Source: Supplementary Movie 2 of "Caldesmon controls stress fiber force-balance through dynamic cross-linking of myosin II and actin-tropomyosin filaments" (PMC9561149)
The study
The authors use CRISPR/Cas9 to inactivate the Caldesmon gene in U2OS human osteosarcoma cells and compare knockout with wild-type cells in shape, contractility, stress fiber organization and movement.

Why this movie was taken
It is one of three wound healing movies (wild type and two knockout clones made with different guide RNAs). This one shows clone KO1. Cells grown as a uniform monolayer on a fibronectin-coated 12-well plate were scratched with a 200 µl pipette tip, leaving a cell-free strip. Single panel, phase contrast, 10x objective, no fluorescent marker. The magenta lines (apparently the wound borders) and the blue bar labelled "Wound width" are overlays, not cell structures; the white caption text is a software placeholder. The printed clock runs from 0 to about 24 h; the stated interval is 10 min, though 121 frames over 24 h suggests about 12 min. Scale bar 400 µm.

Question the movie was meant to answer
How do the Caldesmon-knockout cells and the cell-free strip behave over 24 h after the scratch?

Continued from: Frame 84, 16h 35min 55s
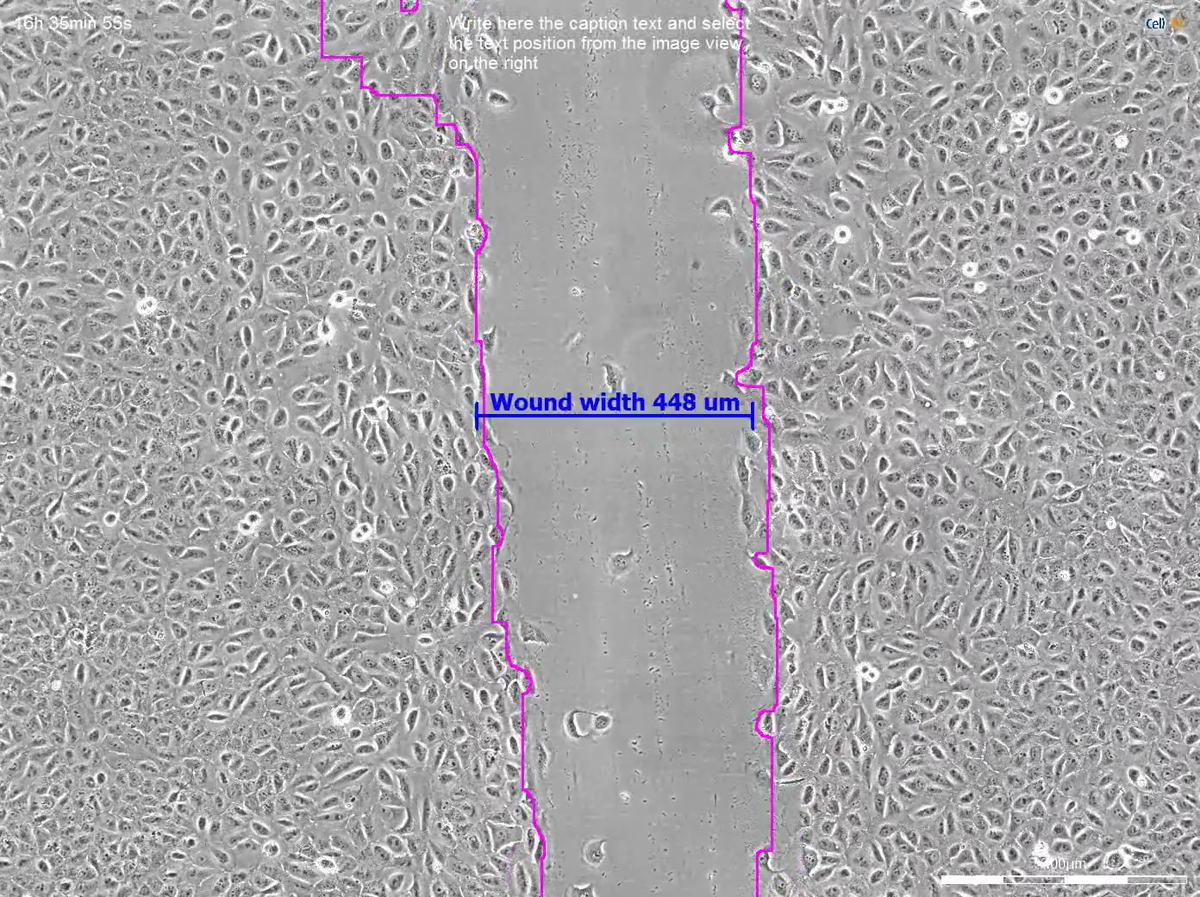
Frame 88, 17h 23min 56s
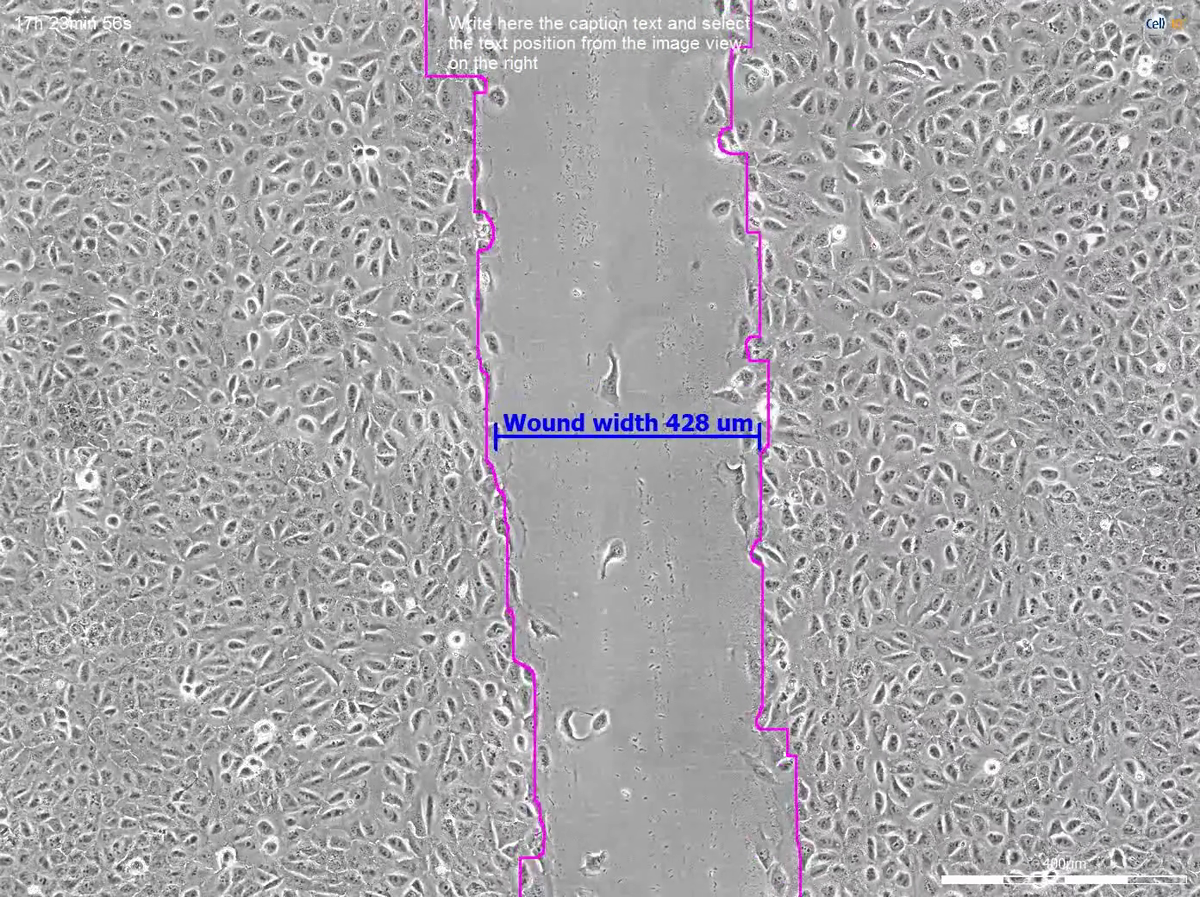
The knockout sheets keep closing the wound, now a little more slowly. The gap reads 428 µm, down from 448 µm, but the earlier value was inflated by tracing into sparse sheet. The cell edges approach at about 17 µm/h, against 21–23 in the preceding hours, too short an interval to be sure. A brief reading of 484 µm comes from the border looping deep into one intact sheet, so nothing reopened. Each margin gains 10 µm or less. At the lower end of one edge, the apparent retreat is the trace running behind loosely spaced leading cells.

Near mid-wound on that same side, a front-row cell keeps a pointed process directed into the strip while the trace falls back behind it. A bright rounded cell appears just behind, probably entering mitosis.

The central stranded cell stretches from compact to a long spindle, and the cell below it becomes hooked, yet neither travels far. Caldesmon-deficient cells can therefore still elongate strongly; sustained directional movement is what these isolated cells lack.

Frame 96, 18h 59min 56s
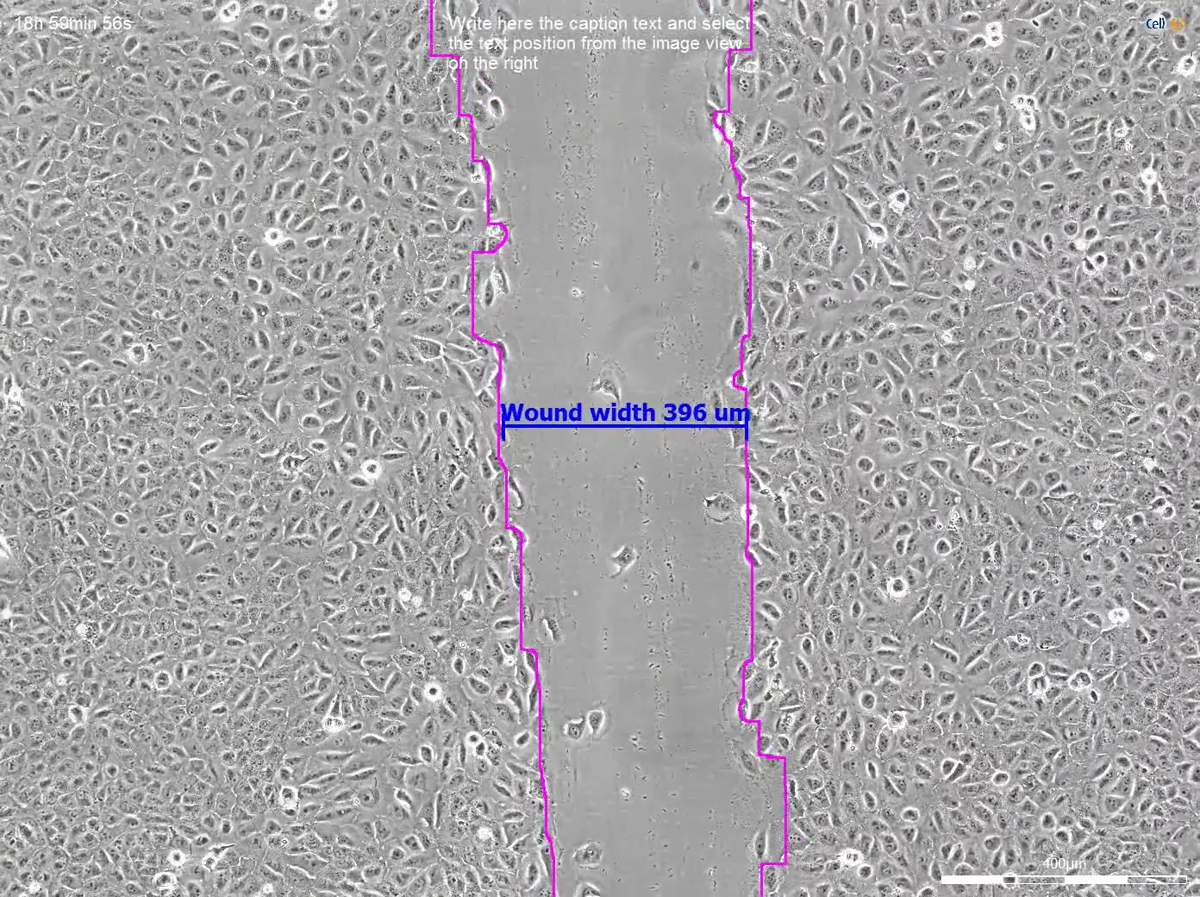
The knockout sheets keep closing the wound, with a second, mild slowing now apparent. The printed gap falls from 428 to 396 µm, and the brief 426 µm reading is the trace looping into intact sheet. The cell edges approach at about 15 µm/h, and at 16 µm/h since 16 h 36 min, compared with 21–24 before. One margin gains about 20 µm over much of its length, the other mostly less than 10 µm; its larger apparent gain is partly the trace catching up with leading cells, including the one with the pointed process. Rows behind slow as well, from about 10 to 7 µm/h, so the whole front zone is losing pace, not just its leaders.

Just below, an elongated edge cell moves some 30 µm into the strip and becomes broad, leaving bare substrate behind it; weak contacts probably let it go.

Deep in the opposite sheet, two rounded cells become doublets within 12 minutes and largely flatten by 36 minutes after that, so mitotic exit and re-adhesion remain quick without Caldesmon. The central stranded spindle retracts into a compact, branched form, again with little net travel.

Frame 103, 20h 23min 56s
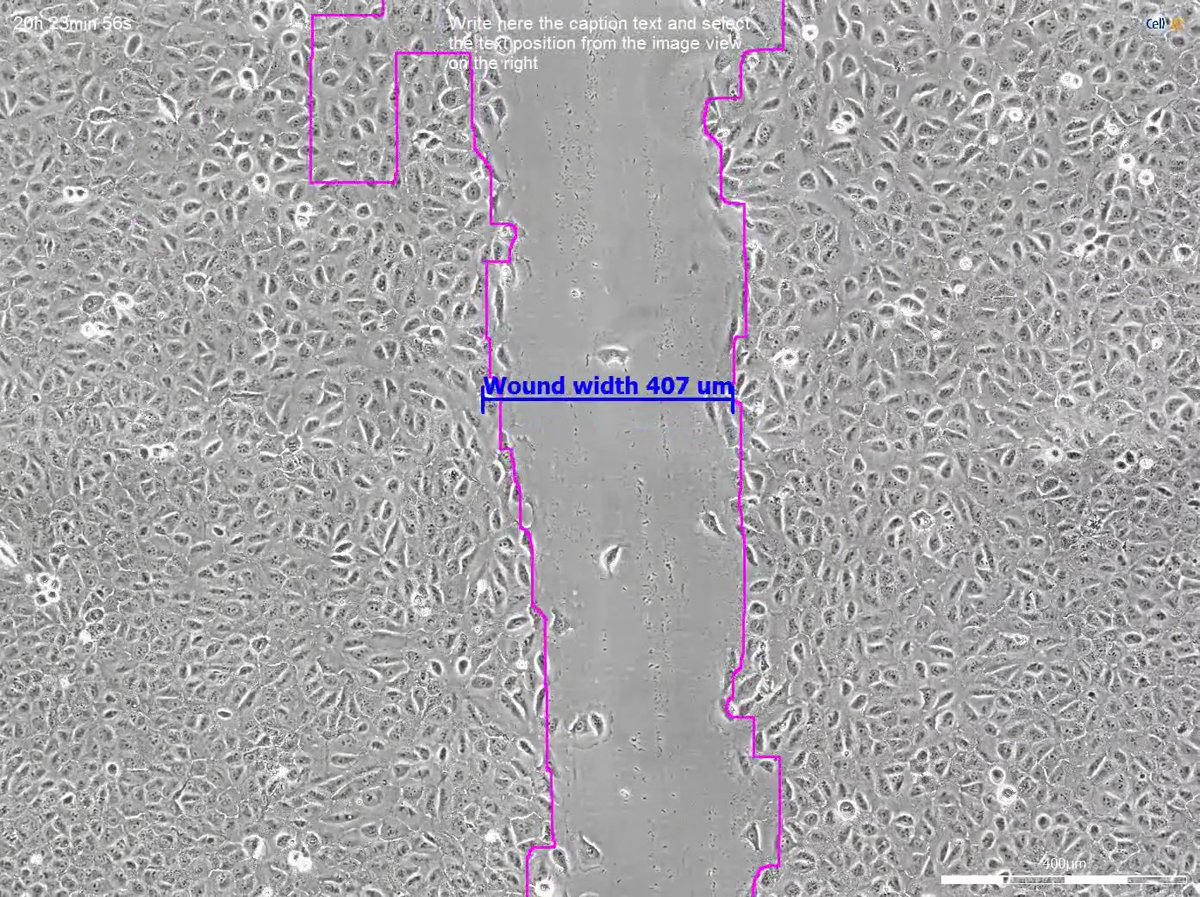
The knockout sheets keep closing the wound at the same slow pace. The gap falls from 396 to 375 µm in 72 minutes, about 17 µm/h. The final 407 µm is not a reopening, because the trace suddenly loops into intact sheet at one upper corner. Both margins gain roughly 10–20 µm over much of the lower wound.

The cells ahead of the margins again stall and wait. One spindle-shaped cell that stood some 40 µm in front of the lower edge barely moves while the sheet closes up to it. The broad cell that broke away from the opposite edge narrows and stays close to its place. Over this interval, leaving the sheet brings neither cell any extra speed.

The upper central stranded cell, with a broad thin lamella at its front, shifts about 40 µm along the strip rather than across it. Isolated cells can therefore translocate without Caldesmon, but lack the margin's inward bias.

A few rows behind the upper edge, a rounded cell becomes a doublet and loses its bright outline within the next 12 minutes, so division continues.

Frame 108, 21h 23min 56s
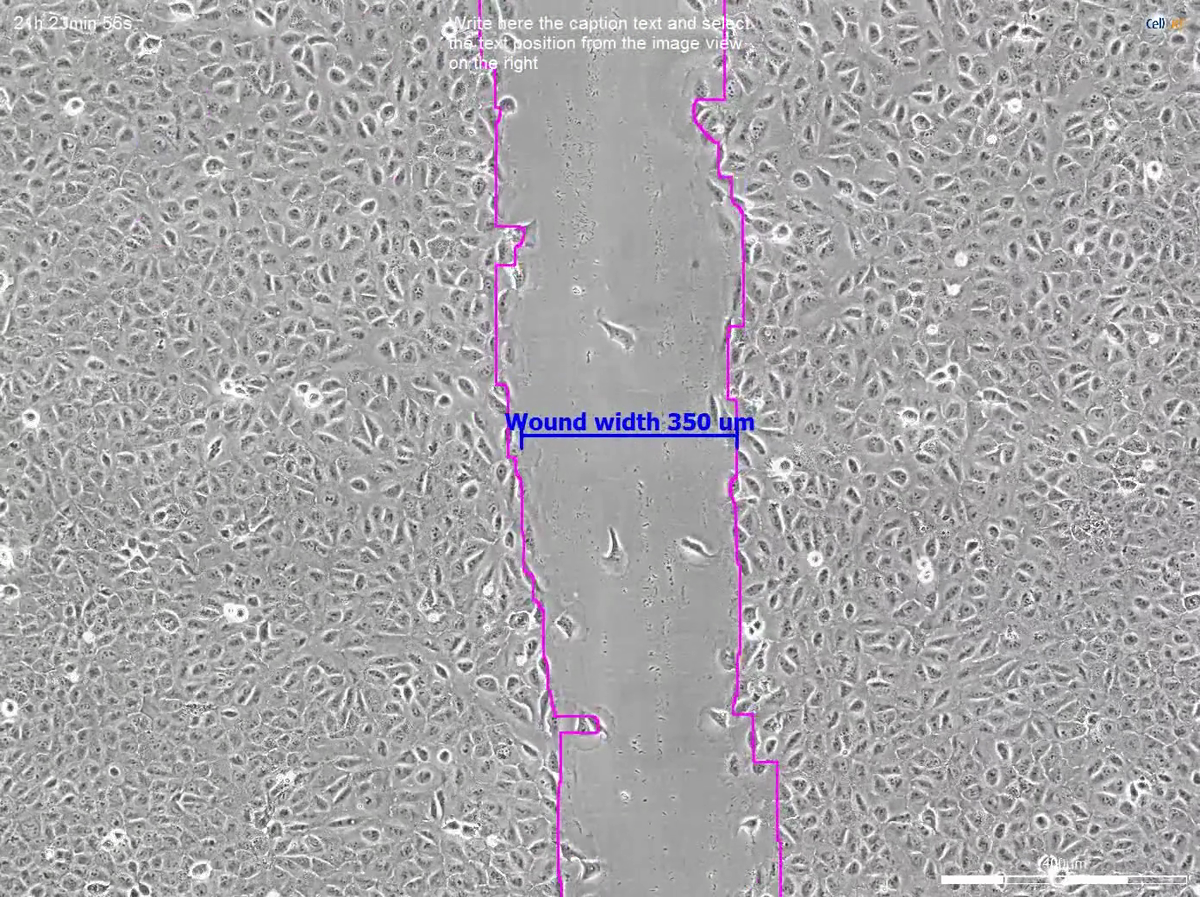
The knockout sheets keep closing the wound at the same slow pace. From the last reliable 375 µm, the gap falls to 350 µm in 72 minutes, about 20 µm/h. The fall from 427 to 350 µm within 12 minutes occurs when the trace stops looping into intact sheet, so it is not a surge. Each margin gains about 10 µm over most of its length and up to 20 µm near the lower end.

The cell that broke away from the slower edge now moves on, about 25 µm inward and 35 µm along the strip, and turns from lying along the edge to pointing more across it. It outpaces its margin, so leaders can resume crawling after a pause.

The upper central cell stretches into a tapered form and shifts about 30 µm, again mainly along the strip. The one below elongates with little travel.

In the slower sheet, a mitotic-looking doublet flattens, while a bright rounded form just behind the edge becomes a doublet, another division.

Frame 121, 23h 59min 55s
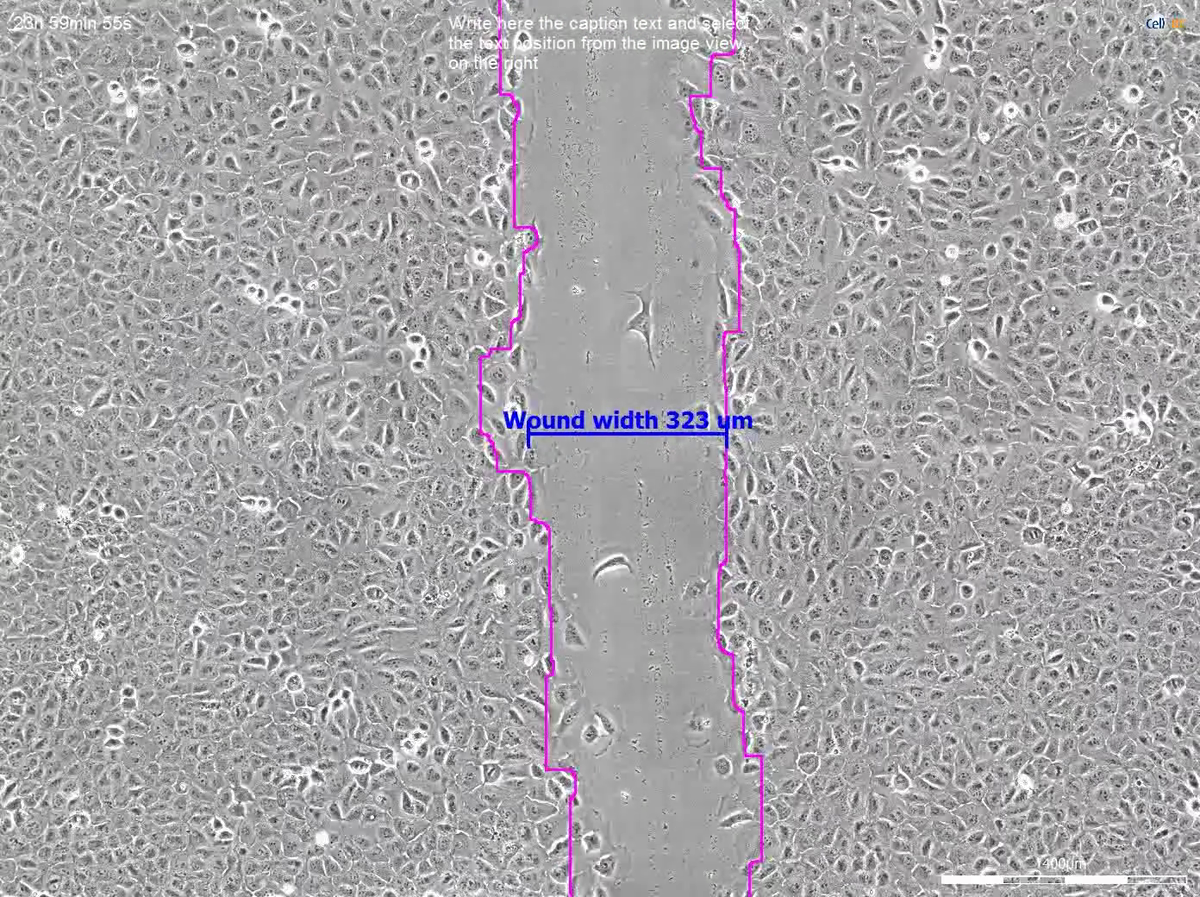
The knockout sheets reach 24 h still closing the wound, which remains open. The printed gap falls from 350 to 323 µm in 2.6 h, but the last trace dips behind one intact margin; the cell edges approach at about 14 µm/h. Both edges gain roughly 10–30 µm over much of their length, so this is slow, perhaps slightly slower than before, and not arrested. Movement now reaches far back: cells 250 and 450 µm behind the edge drift inward at 5–6 µm/h, almost as fast as those at the front. In all, the gap narrows by about two-thirds, fastest in the first five hours; this movie alone cannot tell whether that reflects Caldesmon loss.

Low in the wound, one cell from each side pushes about 25–30 µm inward ahead of its margin, showing again that loose contacts let leaders separate. The earlier breakaway cell instead drifts some 60 µm along the strip while its margin gains on it. The upper central cell becomes branched and the lower one crescent-shaped, probably spreading a lamella, with only modest displacement.

Deep in one sheet, bright doublets flatten within about 50 minutes, so division persists while closure slows.

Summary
U2OS cells lacking Caldesmon close a scratch mainly as two loosely joined sheets. Edge cells probably crawl by actin-driven protrusion and integrin traction on fibronectin, while contact with cells behind biases them into free space; none of this machinery is resolved in phase contrast. The margins move almost immediately and approach at about 40 µm/h for some 5 h. Closure then drops to a steady 21–24 µm/h until about 16.5 h and to about 16 µm/h afterwards. The printed gap goes from 886 to 323 µm, and the wound stays open. Its jumps, plateaus and reopenings come from border tracing.

Inward movement spreads backward. In the first 2 h cells near the edge move and those about 450 µm behind do not; the deep cells join from about 4–6 h, and by the end front and deep rows drift inward at a similar 5–6 µm/h. Leaders move ahead, often stall and are commonly overtaken, although some resume crawling. Cells keep rounding, forming doublets and respreading, commonly within about an hour; other bright bodies that never divide are probably dead cells carried along. Cells stranded in the strip adhere, divide and change shape, but lack steady inward movement.

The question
Both knockout sheets advance, and the strip narrows by about two-thirds without closing. Caldesmon is therefore dispensable for starting and sustaining wound migration here. The companion movies supply the comparison. Measured from the cell edges, the wild-type gap falls from roughly 865 µm to a nearly closed strip by 23.75 h, whereas each knockout clone closes only about 580 µm. The wild type is faster in the first 6 h (about 44 µm/h, against 36–39 in the clones) and seems modestly faster later. Its printed starting width of 720 µm is too small, because the border there follows scuffed substrate ahead of the true edge. Both clones slowing alike makes Caldesmon loss a likely cause, but these are single wells without rescue. Elsewhere the sign differs: knockdown doubled transwell migration of prostate cancer cells (PMC4537036), so the effect probably depends on cell type and assay. Stress fibers and contractility cannot be judged.

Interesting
1. Stranded cells elongate and branch, but one drifts about 135 µm along the strip and only about 60 µm across it in the last 9 h, while another stays almost in place for over 15 h. They may lack contact-derived bias, or follow grooves left by the tip. The behaviour is clear, but only a few cells show it. Tracking isolated cells on scratched and smooth fibronectin, and beside barrier-made edges, would separate these.

2. Leaders repeatedly leave bare substrate behind, pause and are overtaken, while some move again. Wild-type cells also detach ahead of a front that looks more finger-like, so this is not a knockout trait. Weak junctions may permit separation, and lost contact may weaken polarity; that cause is a guess. Live N-cadherin and Rac imaging in knockout, rescued and wild-type cells would test it.

3. Closure slows while short-lived roundings in the sheets do not become rarer, so a proliferation arrest is an unlikely cause. The wild type and the second clone also slow after the first hours, so the early drop is not specific to this clone. It may mark the end of front-cell spreading, after which the edge advances only as fast as the rows behind follow. Falling traction or altered medium could add to it. Traction force microscopy, medium replacement and mitotic inhibition, with matched wild-type controls, would separate these.

